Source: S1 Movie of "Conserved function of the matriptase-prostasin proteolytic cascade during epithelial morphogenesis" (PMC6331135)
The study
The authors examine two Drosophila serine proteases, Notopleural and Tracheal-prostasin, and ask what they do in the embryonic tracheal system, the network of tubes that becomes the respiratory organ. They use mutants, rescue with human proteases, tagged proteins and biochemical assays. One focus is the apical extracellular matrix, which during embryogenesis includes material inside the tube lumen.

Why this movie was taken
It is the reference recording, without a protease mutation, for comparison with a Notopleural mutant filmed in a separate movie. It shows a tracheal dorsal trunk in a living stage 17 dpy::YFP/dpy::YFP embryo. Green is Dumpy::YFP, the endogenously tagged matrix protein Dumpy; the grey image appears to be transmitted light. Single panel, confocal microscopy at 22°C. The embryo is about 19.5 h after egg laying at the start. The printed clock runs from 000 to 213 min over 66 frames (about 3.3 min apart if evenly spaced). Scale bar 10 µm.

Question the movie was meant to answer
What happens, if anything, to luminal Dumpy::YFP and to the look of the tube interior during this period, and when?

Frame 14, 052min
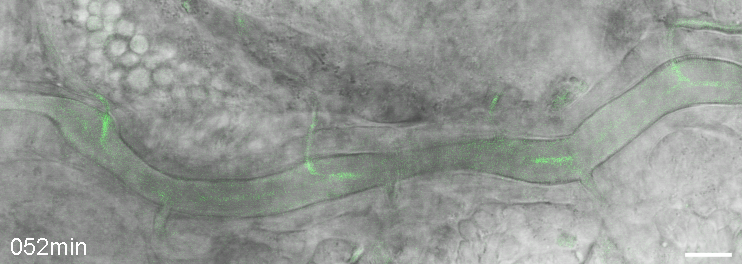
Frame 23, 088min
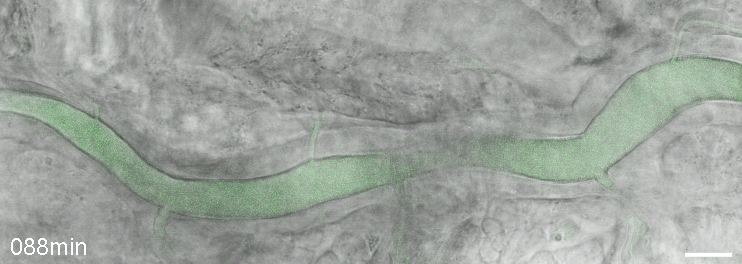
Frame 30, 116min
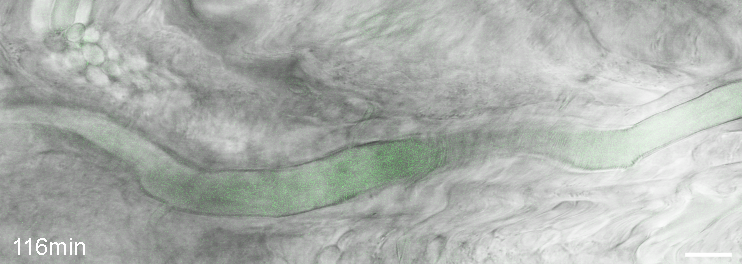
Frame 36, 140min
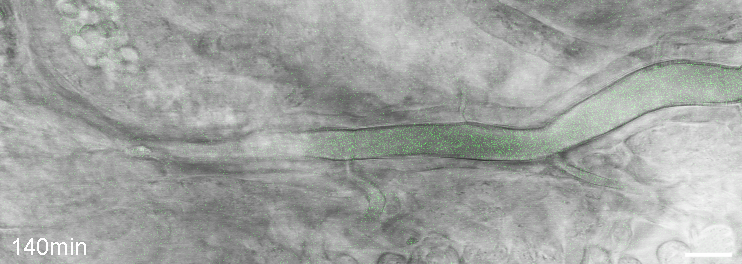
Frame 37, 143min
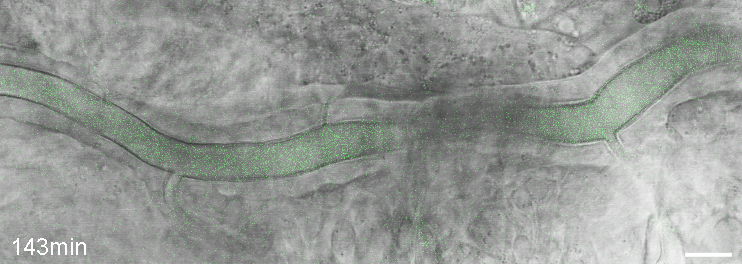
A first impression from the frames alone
Diffuse Dumpy::YFP rises more than the visible core seems able to supply. Between 72 and 96 min the lumen brightens from wall to wall as the core vanishes, against an overall fading trend and without brightening of outside tissue. By then the core was a thin, faint strand. Matrix outside the plane, new secretion, or a gain in YFP brightness on release (dequenching or a pH change) could supply the excess. Proteolytic release is a plausible cause, but the frames do not identify it.

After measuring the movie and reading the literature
Tube-wide glow doubles as Dumpy matrix dissolves
In one filmed fly embryo, the airway filled with about twice the fluorescence seen just before as its internal protein cable vanished; freed protein drifting in from stretches the laser had not bleached is the likeliest source, but this was not seen directly.

The late fly embryo's airway holds a solid matrix containing Dumpy, which must go before gas enters. In this single wild-type movie, removal has a middle step: after more than an hour of fading, and as the last core strand vanishes, the lumen turns uniformly green between about 76 and 96 min, then fades.

What is seen. Signal per tube length, assuming a symmetric cylinder, rises 2.1 to 2.4-fold in 3 of 3 measurable segments. Tissue does not brighten and the overlay unit is constant, which argues against a gain or laser step. The visible core excess is only 1-3% of the gain, so the first reader's shortfall is confirmed. But the peak is only 47-62% of the first frame: it exceeds the faded pool, not the original one.

What speaks against a simple account. If brighter material entered from outside the field, the ends should lead. They do not: the right edge never led, and the left led clearly in one frame, no more than before release. The unseen trunk, lifetime and pH cannot be tested here.

What is supported. The earlier fade is largely photobleaching. Core, wall and lumen fade together; green cells outside the tube fade alike; and the Notopleural mutant fades about five-fold although its core and shell persist. Published FRAP shows stage 16 Dumpy is immobile, so a bleached cable should stay bleached until released.

What is inferred. Once dissolved, fragments could mix with less-bleached material from outside the field; simple arithmetic gives roughly the observed size. I hold this at about 45%. A brightness gain of YFP on release, at about 22-24%, fits the near-synchronous rise and is not excluded. Shell or out-of-plane release, secretion and optics are less likely. Proteolysis as the trigger is consistent with 0 of 1 mutant showing the rise, but one embryo per genotype does not prove it.

In print. The source paper reports condensation and clearance; its fixed images go from condensed cable to empty lumen. The nearest other paper, PMC10597583, reports static Dumpy that is degraded in stage 17. Neither describes the diffuse rise in the passages read.

Next tests. Image a never-scanned embryo, or trunk stretch, across this window. No rise would favour bleaching and mixing; a doubling would favour brightness gain or secretion, and lifetime imaging would separate those.

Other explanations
1. YFP brightness gain on release (dequenching or a lumen pH rise), about 24%. For: near-synchronous, wall-to-wall rise without an edge front. Against: nothing measures lifetime or pH; not excluded.
2. In-field wall, shell or out-of-plane Dumpy alone, conserved brightness, about 12%. For: the shell is real and larger than the core; no z-stack. Against: a budget that includes the shell under axial symmetry still doubles in 3 of 3 segments.
3. New secretion, or YFP recovering from a dark state, about 9%. Against: no brightening seen in the epithelium; clearance is under way.
4. Optical clearing or focus, about 5%. Against: frames 22-26 at different focal depths agree in the middle and right; lumen transmission changes 137 to 148, in step with tissue 156 to 166.
5. Laser, gain or display change, about 2%. Against: checks.
6. Autofluorescent material, or another cause, about 3%. No untagged control.

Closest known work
Nearest: PMC10597583 (opened). Same: tracheal Dpy::eYFP, immobile by FRAP in stage 16, static in the lumen, degraded in stage 17, retained in Np mutants; mCherry::Pio is shed by Np. Differs: no transient rise of diffuse Dpy in passages read; its videos were not viewed. Left as new: the short diffuse phase and its roughly two-fold rise, in one embryo.
PMC6331135 (source, opened): clearance and its need for Np; no rise.
PMC10564452 (opened) and PMC6522504 (opened): live clearance of other luminal cargoes by apical endocytosis from about 18-19 h; no rise in passages read.
PMC6333334 (opened): maturation sequence and Dumpy staining.
PMC9870157 (not opened): aECM clearance genes.
PMC9129874 (not opened, abstract): unbleached probe replacing bleached probe by diffusion at synapses, the same physical principle.

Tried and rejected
Edge-first influx: tested twice, no front found; counted against the leading explanation. Matching focal planes by tissue correlation: too low to use (0.06-0.33). Off-tube tissue as a bleaching ruler: depends on an unknown offset. Gut granules fade irregularly (9.0 to 4.3 over frames 1-14), not a clean ruler. Mutant grey levels are not comparable between frames because the overlay unit shifts from 5 to 12, so they were redone in units and lit-pixel fractions; the mutant laser dose is unknown, so its fade supports bleaching only qualitatively. Searches on lumen pH, Dumpy FRAP and brightening on solubilisation found no report of the rise.

